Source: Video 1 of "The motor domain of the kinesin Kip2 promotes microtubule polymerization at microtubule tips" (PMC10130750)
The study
The authors use live imaging of budding yeast (Saccharomyces cerevisiae), modelling and biochemistry to ask how the motile kinesin Kip2 and its partner Bik1 affect astral (cytoplasmic) microtubules, and what each domain of Kip2 does.

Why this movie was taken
It follows a domain swap. The cell expresses a chimera made of the motor domain of another kinesin, Kip3, joined to the non-motor part of Kip2 and tagged with mNeonGreen. Spindle pole bodies (SPBs), where microtubule minus-ends are anchored, are marked with Spc72-GFP. Both tags are green and are shown together in one greyscale panel, so colour cannot separate them. Labels on the opening frame: dashed yellow cell outline, yellow double arrow "spindle", red arrowhead "+end" (plus-end of the astral microtubule). Spinning disk microscopy; 80 time points, 1.07 s apart, about 85 s in all; each time point is repeated over several file frames. Stated scale bar 2 µm.

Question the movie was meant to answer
Where is the chimera in the cell relative to the SPBs and astral microtubule, and how does the signal behave over time?

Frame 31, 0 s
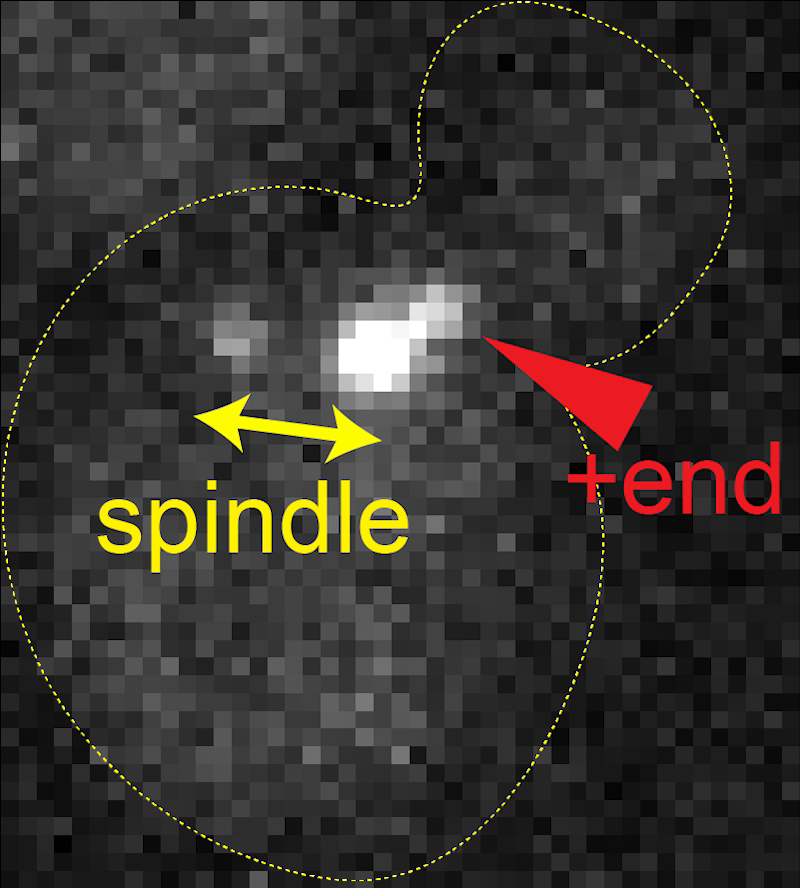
This budding yeast cell has a short bipolar spindle, about 1 µm long, still wholly in the mother and lying near the bud neck, which suggests a stage before anaphase. Each spindle pole body (SPB) is embedded in the nuclear envelope, and Spc72 on its cytoplasmic face anchors the minus-ends of astral microtubules. Their plus-ends explore the cytoplasm and help orient the spindle toward the bud. From other work, Kip2 starts its runs at the SPB, walks to the plus-end and favours growth, whereas Kip3, a kinesin-8, also walks to plus-ends but promotes shrinkage (PMC6754230). The movie's title card gives the genotype as kip2Δ with the chimera at the KIP3 locus, so native Kip2 is absent and native Kip3 has presumably been replaced. The chimera therefore asks what the non-motor part of Kip2 can impose on a foreign motor: where it binds, whether it travels and whether it stays at the tip.

At this moment the SPB nearer the bud is far brighter than its partner, and a short arm of signal runs from it toward the neck, ending at the marked plus-end. The astral microtubule is thus probably short, with chimera along it or at its tip, because Spc72 should stay at the pole. Native Kip3 also decorates the nuclear spindle (PMC6754230), but no line of signal joins the two poles here, so the chimera looks cytoplasmic, as Kip2 is. The pole's asymmetry is harder to read: Spc72 is enriched at the old SPB, usually the bud-facing one (PMC7470843), chimera may also gather there, and the two tags cannot be separated. One frame cannot show movement.

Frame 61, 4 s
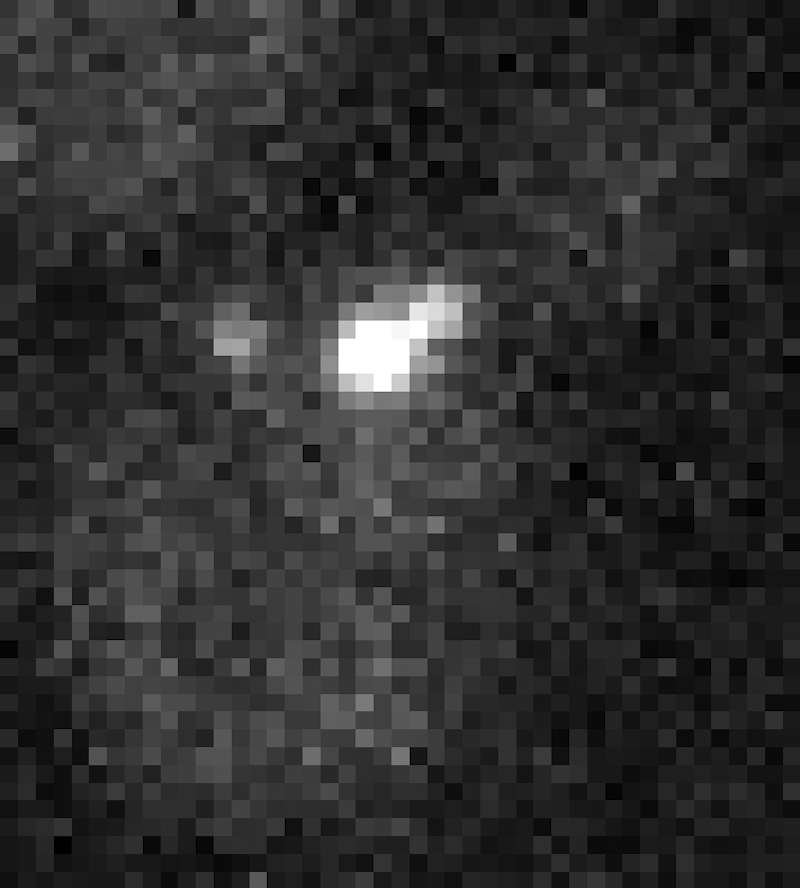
The system has not advanced. The signal at both SPBs, the arm toward the neck and even the background noise match the opening view, so this is the same time point held with the labels removed. The match therefore says nothing about whether the chimera is walking, pausing or exchanging, or whether the astral microtubule is growing or shrinking. Because this first time point is held for over 4 s of playback, times read from the playback now run about 4 s ahead of the cell.

Without the labels, the chimera's distribution at this one instant is easier to judge. The only strong signals are the two SPBs and the short arm from the bud-facing pole, and no comparable spot lies elsewhere in the mother or in the bud. The detectable chimera is thus probably concentrated on this astral microtubule, perhaps at its pole too. The mother's cytoplasm is faintly brighter than the surroundings, which could be a dilute soluble pool or autofluorescence. The plus-end signal stops roughly half a micrometre short of the neck, so nothing here shows the microtubule reaching the bud cortex.

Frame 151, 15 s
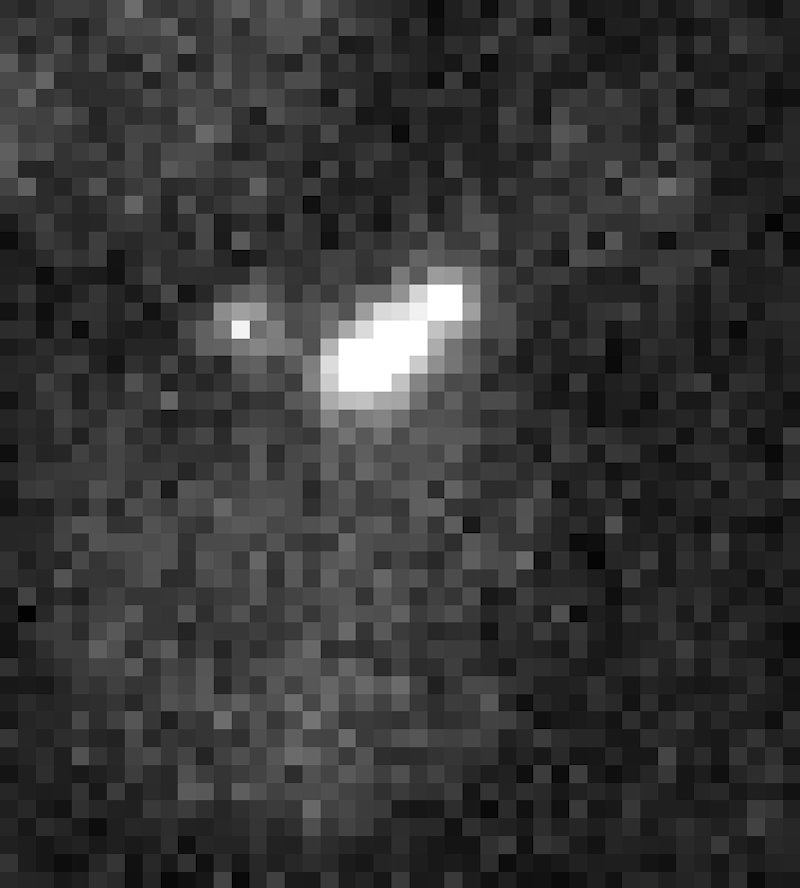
The bud-facing astral microtubule grows and then begins to shrink, and the chimera builds up at its plus-end through both phases. The distance from pole to plus-end focus rises from about 0.5 to 0.75 µm by 10–11 s (taking the companion movie's image scale), then falls back to about 0.6 µm by 15 s. Over the whole span the plus-end focus brightens about one and a half times, from a dim extension of the pole into a distinct spot. Spc72 should stay at the pole, so this gain is most likely chimera, delivered faster than it leaves.

The growth, near 2 µm per minute, is in the range measured for preanaphase astral microtubules with native Kip2 (1.4 ± 1.1 µm per minute, PMC6754230), and brings the tip close to the neck without visibly entering the bud. From other work, Kip2 loads near the SPB and walks outward. No separate spot is resolved travelling along this short microtubule, and the filled gap between pole and tip at 15 s can come simply from the two foci drawing closer. Direct binding from the cytoplasm remains possible, and tilting in depth could mimic part of the length change.

Accumulation has thus not brought sustained growth: the microtubule turns from growing to shortening with its tip still loaded. The other SPB stays dim, with no visible arm, and the spindle keeps its length.

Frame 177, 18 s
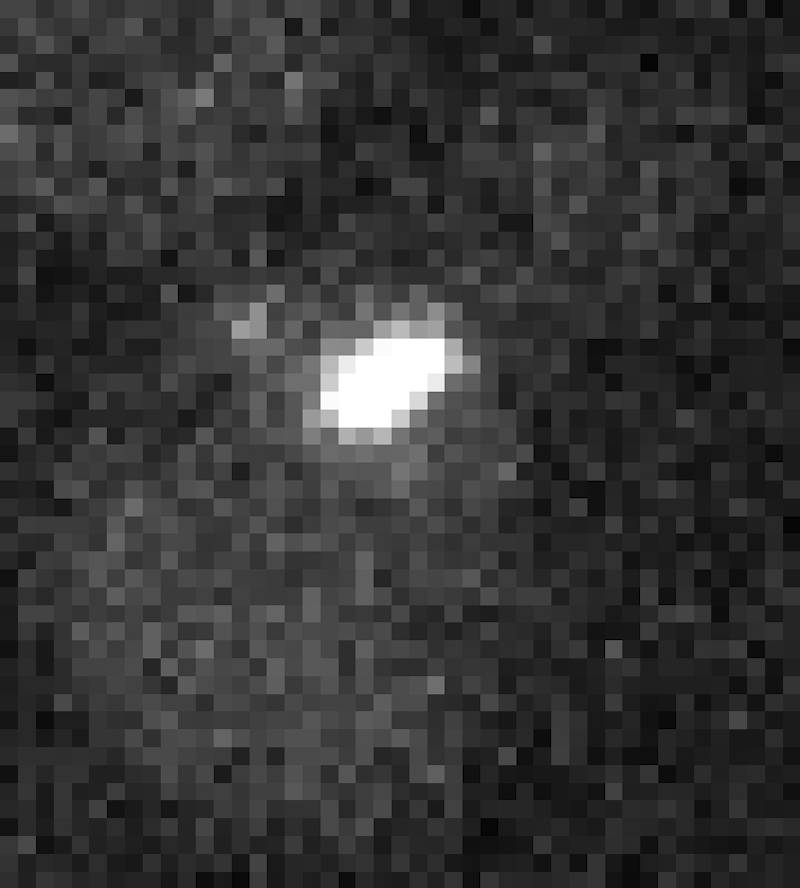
The astral microtubule keeps shortening, and the chimera rides its plus-end back toward the SPB. The distance from pole to plus-end focus drops from about 0.6 to 0.45 µm, so the narrow arm still seen at 15–16 s becomes one stout body by 18 s. From the first shortening just before 15 s, the average is about 2–2.5 µm per minute, within the range measured for shrinking astral microtubules in other preanaphase cells (2.0 ± 1.4 µm per minute, PMC6754230). A microtubule tilting out of the focal plane would also bring pole and tip together in projection, so the movie alone does not exclude that.

The plus-end signal does not fade as the length falls, so the chimera is retained on a shortening end rather than shed from it. A Kip3 motor would be expected to favour shrinkage, but one microtubule cannot show that the chimera caused this. No travelling spot is resolved.

The bright SPB and its microtubule also shift deeper into the mother, by roughly 0.2 µm, mainly around 17 s, after shortening has begun. The far SPB barely moves, so the spindle probably pivots rather than translating as a whole. Loss of contact near the neck, a transient force on the microtubule or passive nuclear movement could explain this. The far SPB's fading at 18 s probably reflects focus or noise rather than loss of Spc72.

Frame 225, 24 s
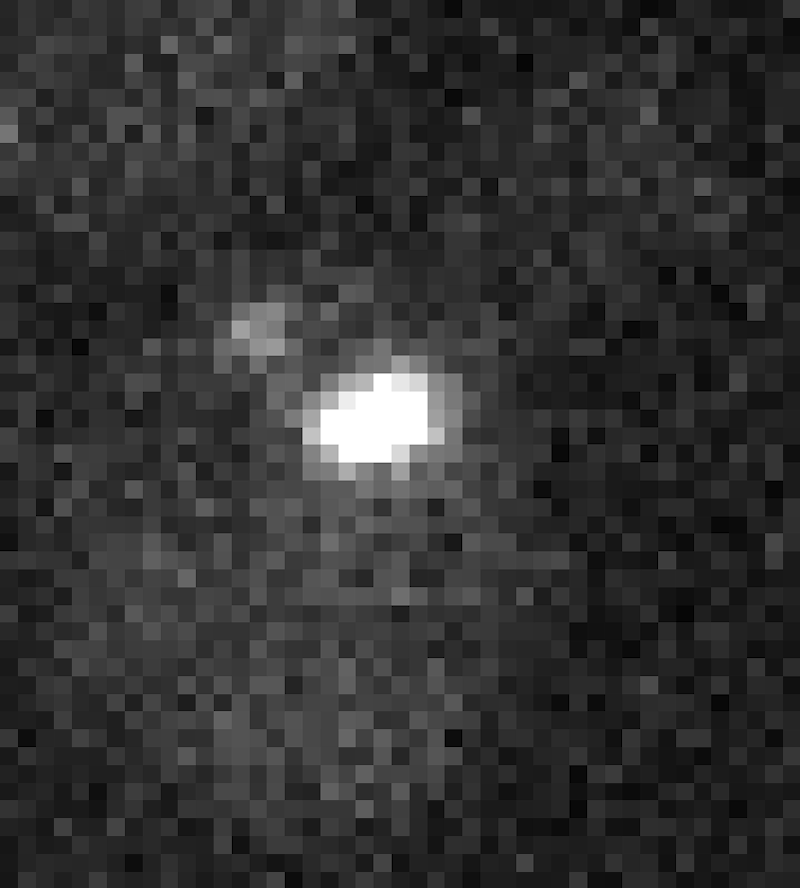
The astral microtubule stays short and probably shortens a little more, while the chimera remains concentrated on it right beside the bud-facing SPB. The two ends of the signal draw from about 0.45 to 0.4 µm apart, much more slowly than before, with no outgrowth. Total signal does not fall, and the outer end now appears to hold about half of it or more, although saturation makes that split approximate. Chimera thus stays at the plus-end of a short microtubule instead of being lost with the lattice. Tilt out of the focal plane could still account for some of the foreshortening.

The spindle keeps pivoting: the bright pole and its arm move about 0.3 µm deeper into the mother while the far SPB holds its place, and pole-to-pole distance changes little. The arm also changes angle, steepening by 21–22 s and then flattening, so the microtubule probably swings about its SPB anchor. In cells with Kar9 such pivoting is largely motor-driven, but without Kar9 it looks thermal (PMC3983083), so whether motor pulling, cortical contact or nuclear drift drives it here is unclear. The far SPB's return to view supports the idea that its fading at 18 s was not Spc72 loss.

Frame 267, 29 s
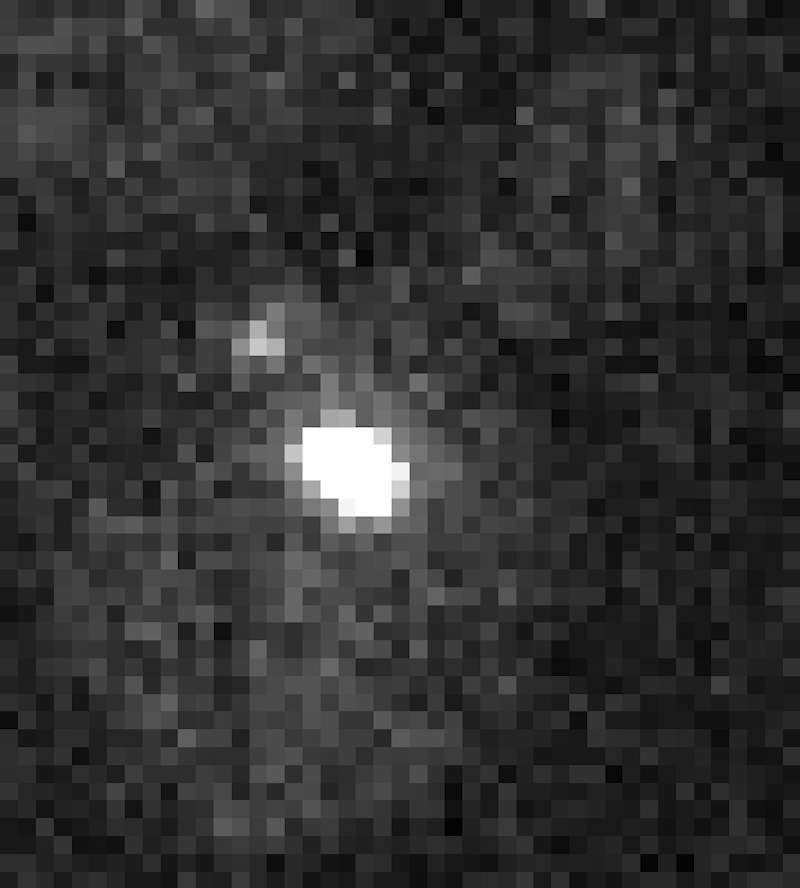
The short astral microtubule swings around its SPB anchor while the chimera stays on it. The merged signal remains elongated through about 28 s, becoming only gradually more compact, and its long axis turns from pointing across the cell to pointing roughly away from the far SPB by 29 s. The outer end still seems to carry much of the signal. The length does not visibly recover at any of these angles: the two ends stay 0.25–0.35 µm apart, close to the limit of what can be resolved. A very short or slowly shortening microtubule explains this more simply than one sweeping repeatedly through the focal plane, though tilt is not excluded. Total signal is maintained, so retention near the pole looks persistent, although saturation hides any exchange of motors.

The spindle continues to pivot, the bright pole-and-microtubule signal moving farther into the mother around a nearly stationary far SPB. Pole separation remains about the same, so this is reorientation rather than anaphase elongation. With the plus-end barely resolved and the cortex unmarked, a pull or push by the microtubule cannot be separated from nuclear drift.

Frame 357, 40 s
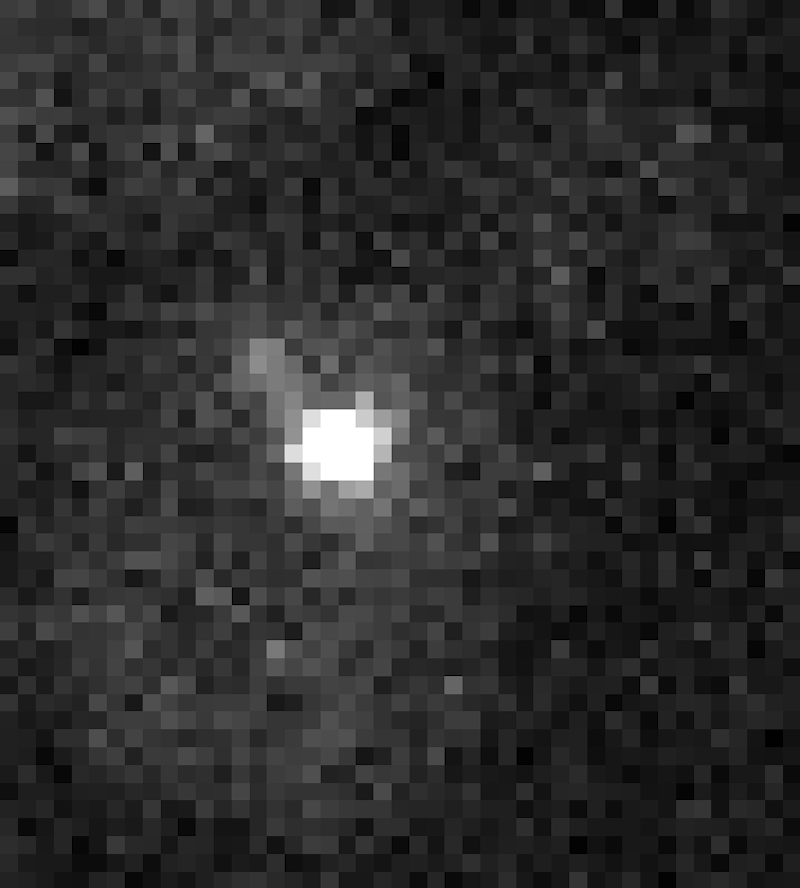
The astral microtubule no longer projects as a distinct arm, and part of the chimera is probably lost with it. The elongated signal rounds up by about 31 s and stays compact through 40 s, with no separate plus-end focus and no outgrowth. Signal at this pole falls by roughly a third, mostly between about 31 and 35 s, then levels off. The far SPB does not fade in parallel and the cytoplasm dims only slightly, so bleaching does not explain the drop; chimera leaving as its microtubule disappears is the likeliest reading, with defocus as an alternative. This fits a microtubule that has shrunk almost to its pole. What remains could be chimera held at the SPB, Spc72-GFP, or both.

The bright pole's drift deeper into the mother stops and reverses by about 0.2 µm at 30–32 s. The poles then appear closer together, from about 1.1 to 0.85 µm by 39–40 s, as the far SPB moves in. The spindle is therefore probably tilting in depth, though slight true shortening is possible. The faint bridge between the poles at 40 s is no more than their overlapping blur would give.

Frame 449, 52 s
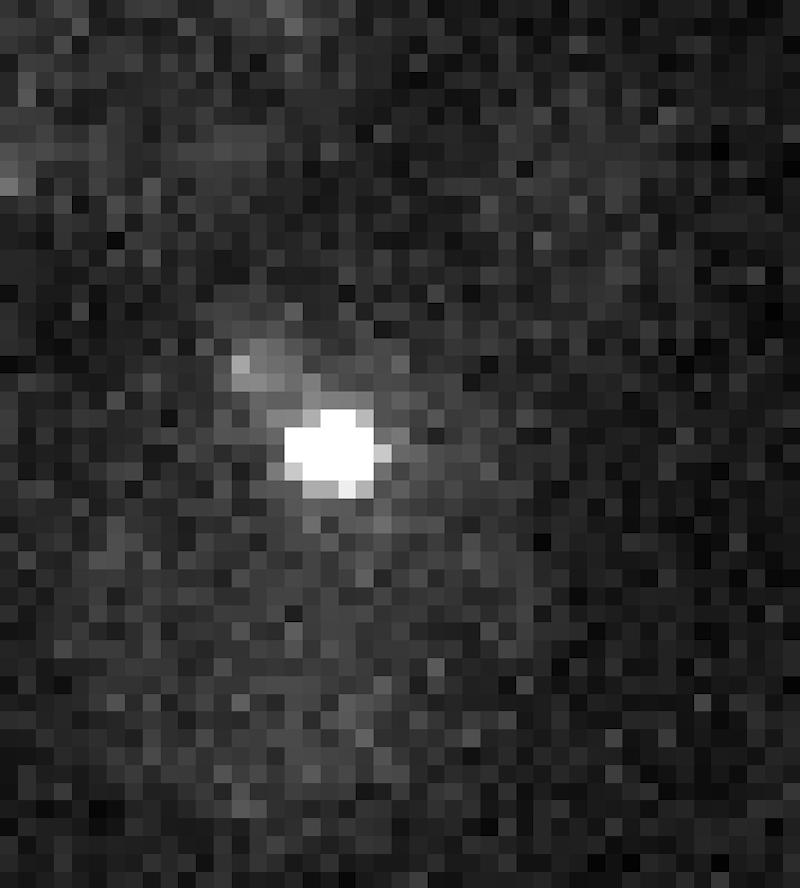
The system settles into a steady state: one compact body persists at the bright SPB for about 12 s, and no astral microtubule arm or plus-end focus re-emerges. It may hold retained chimera, but Spc72-GFP at the same pole cannot be told apart from it. The body's outline barely varies, including the slight broadening at 52 s, so I would not read that as regrowth. A microtubule swinging freely through focus should sometimes show its length, so this persistence makes a very short microtubule somewhat more likely, as a Kip3 motor might favour. One pointing steadily out of the focal plane is still possible.

The signal at this pole has stopped falling, which argues against continuing strong loss of chimera, although saturation hides modest loss or exchange.

The spindle has also stopped pivoting. Both poles nearly hold their positions and separation, so neither anaphase elongation nor sustained pulling by the microtubule is evident. The far SPB flickers but persists without an arm, and the faint bridge between the poles comes and goes, as overlapping blur and noise would, rather than as stably bound chimera should.

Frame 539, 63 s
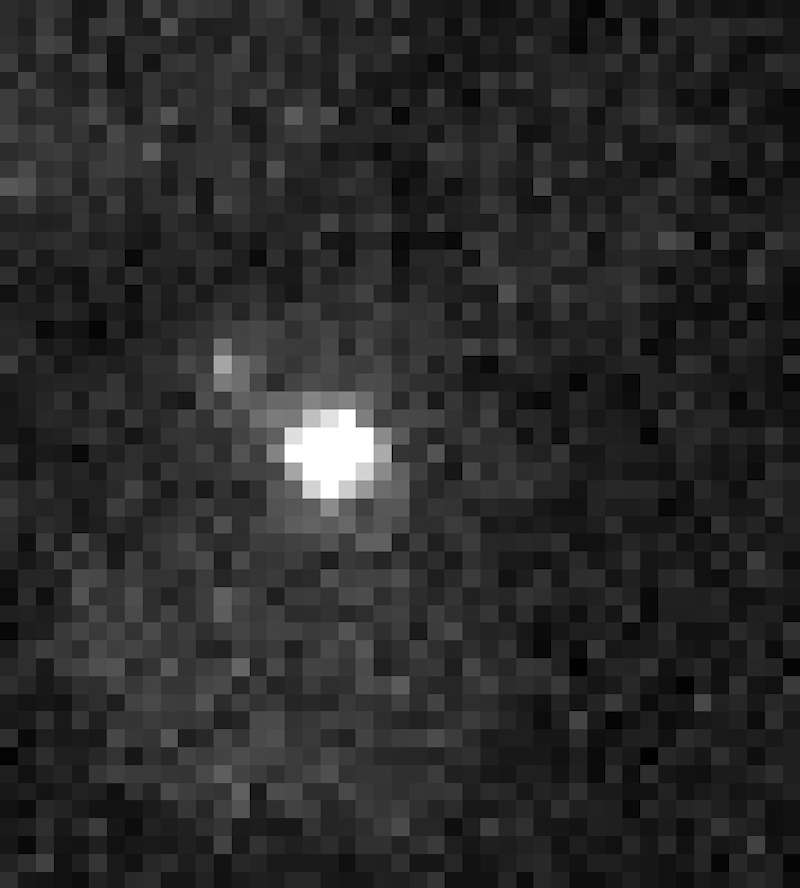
The compact body at the bright SPB persists, but the spindle's steadiness was only a pause. From about 53 to 61 s the bright pole edges about 0.3 µm deeper into the mother while the dim far SPB shifts slightly the other way, so the poles look farther apart, from about 0.85 to nearly 1.2 µm. At about 61–62 s the bright pole jumps back by about 0.2 µm within one time step, and by 63 s separation has fallen again to about 1 µm or less. The brief maximum is only about the separation seen at the start, which does not fit sustained anaphase elongation. A spindle tilting back toward the focal plane could explain it, as could a small length fluctuation.

The quick return suggests a brief force released, or nuclear drift. A short astral microtubule touching the cortex could supply such a force, but none is resolved. A few dim spots beside the pole do not persist, so they are not evidence of regrowth or of chimera walking outward. With no plus-end focus separating during this movement, a very short microtubule is still favoured. The body may contain chimera, Spc72-GFP or both, and saturation still hides exchange at the pole.

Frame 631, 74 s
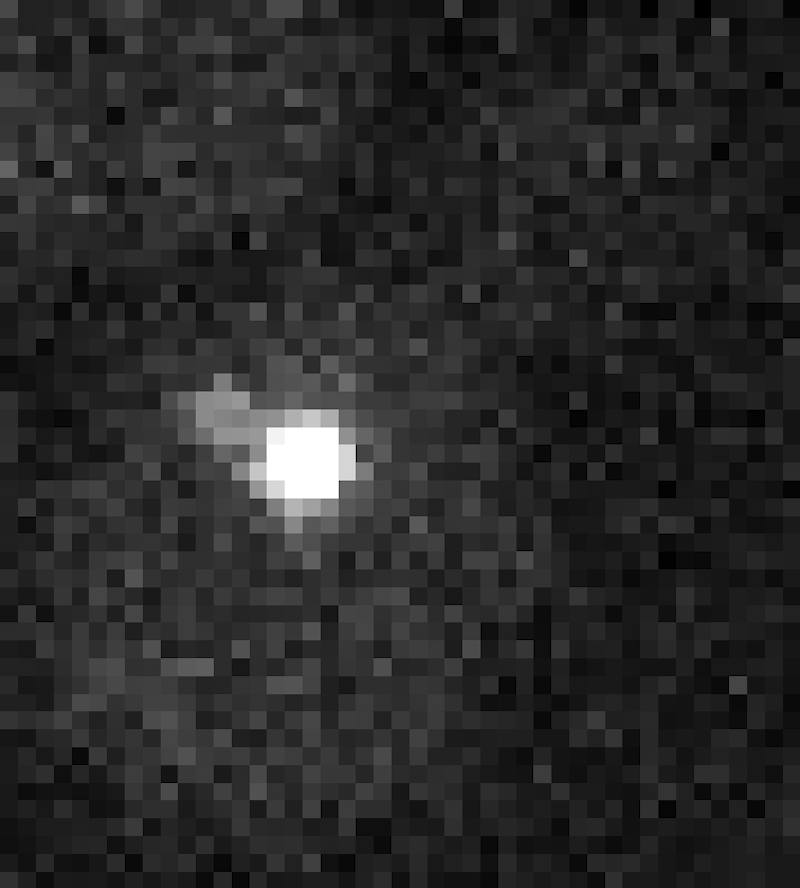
The spindle reorients again, but this time the dim SPB does most of the moving. It swings in toward the bright pole, mainly between 63 and 69 s, by about 0.3 µm, and the spindle axis then changes angle through about 71 s while the bright pole shifts less. Projected pole separation falls by roughly a third, to about 0.65–0.7 µm, before levelling off, further evidence against anaphase elongation. The dim SPB also spreads from a small spot into a broad smudge by 74 s, so the spindle has probably tilted in depth, though slight true shortening cannot be excluded. Signal now bridges the poles; their overlapping blur accounts for it without chimera on spindle microtubules.

The compact body at the bright SPB, of chimera, Spc72-GFP or both, persists through this rotation with its total signal unchanged. It bulges slightly toward the other pole at 70–72 s but is rounder at 74 s, so this is not convincing regrowth. With no plus-end focus or outward-moving spot resolved even as the spindle turns, the associated astral microtubule probably remains very short.

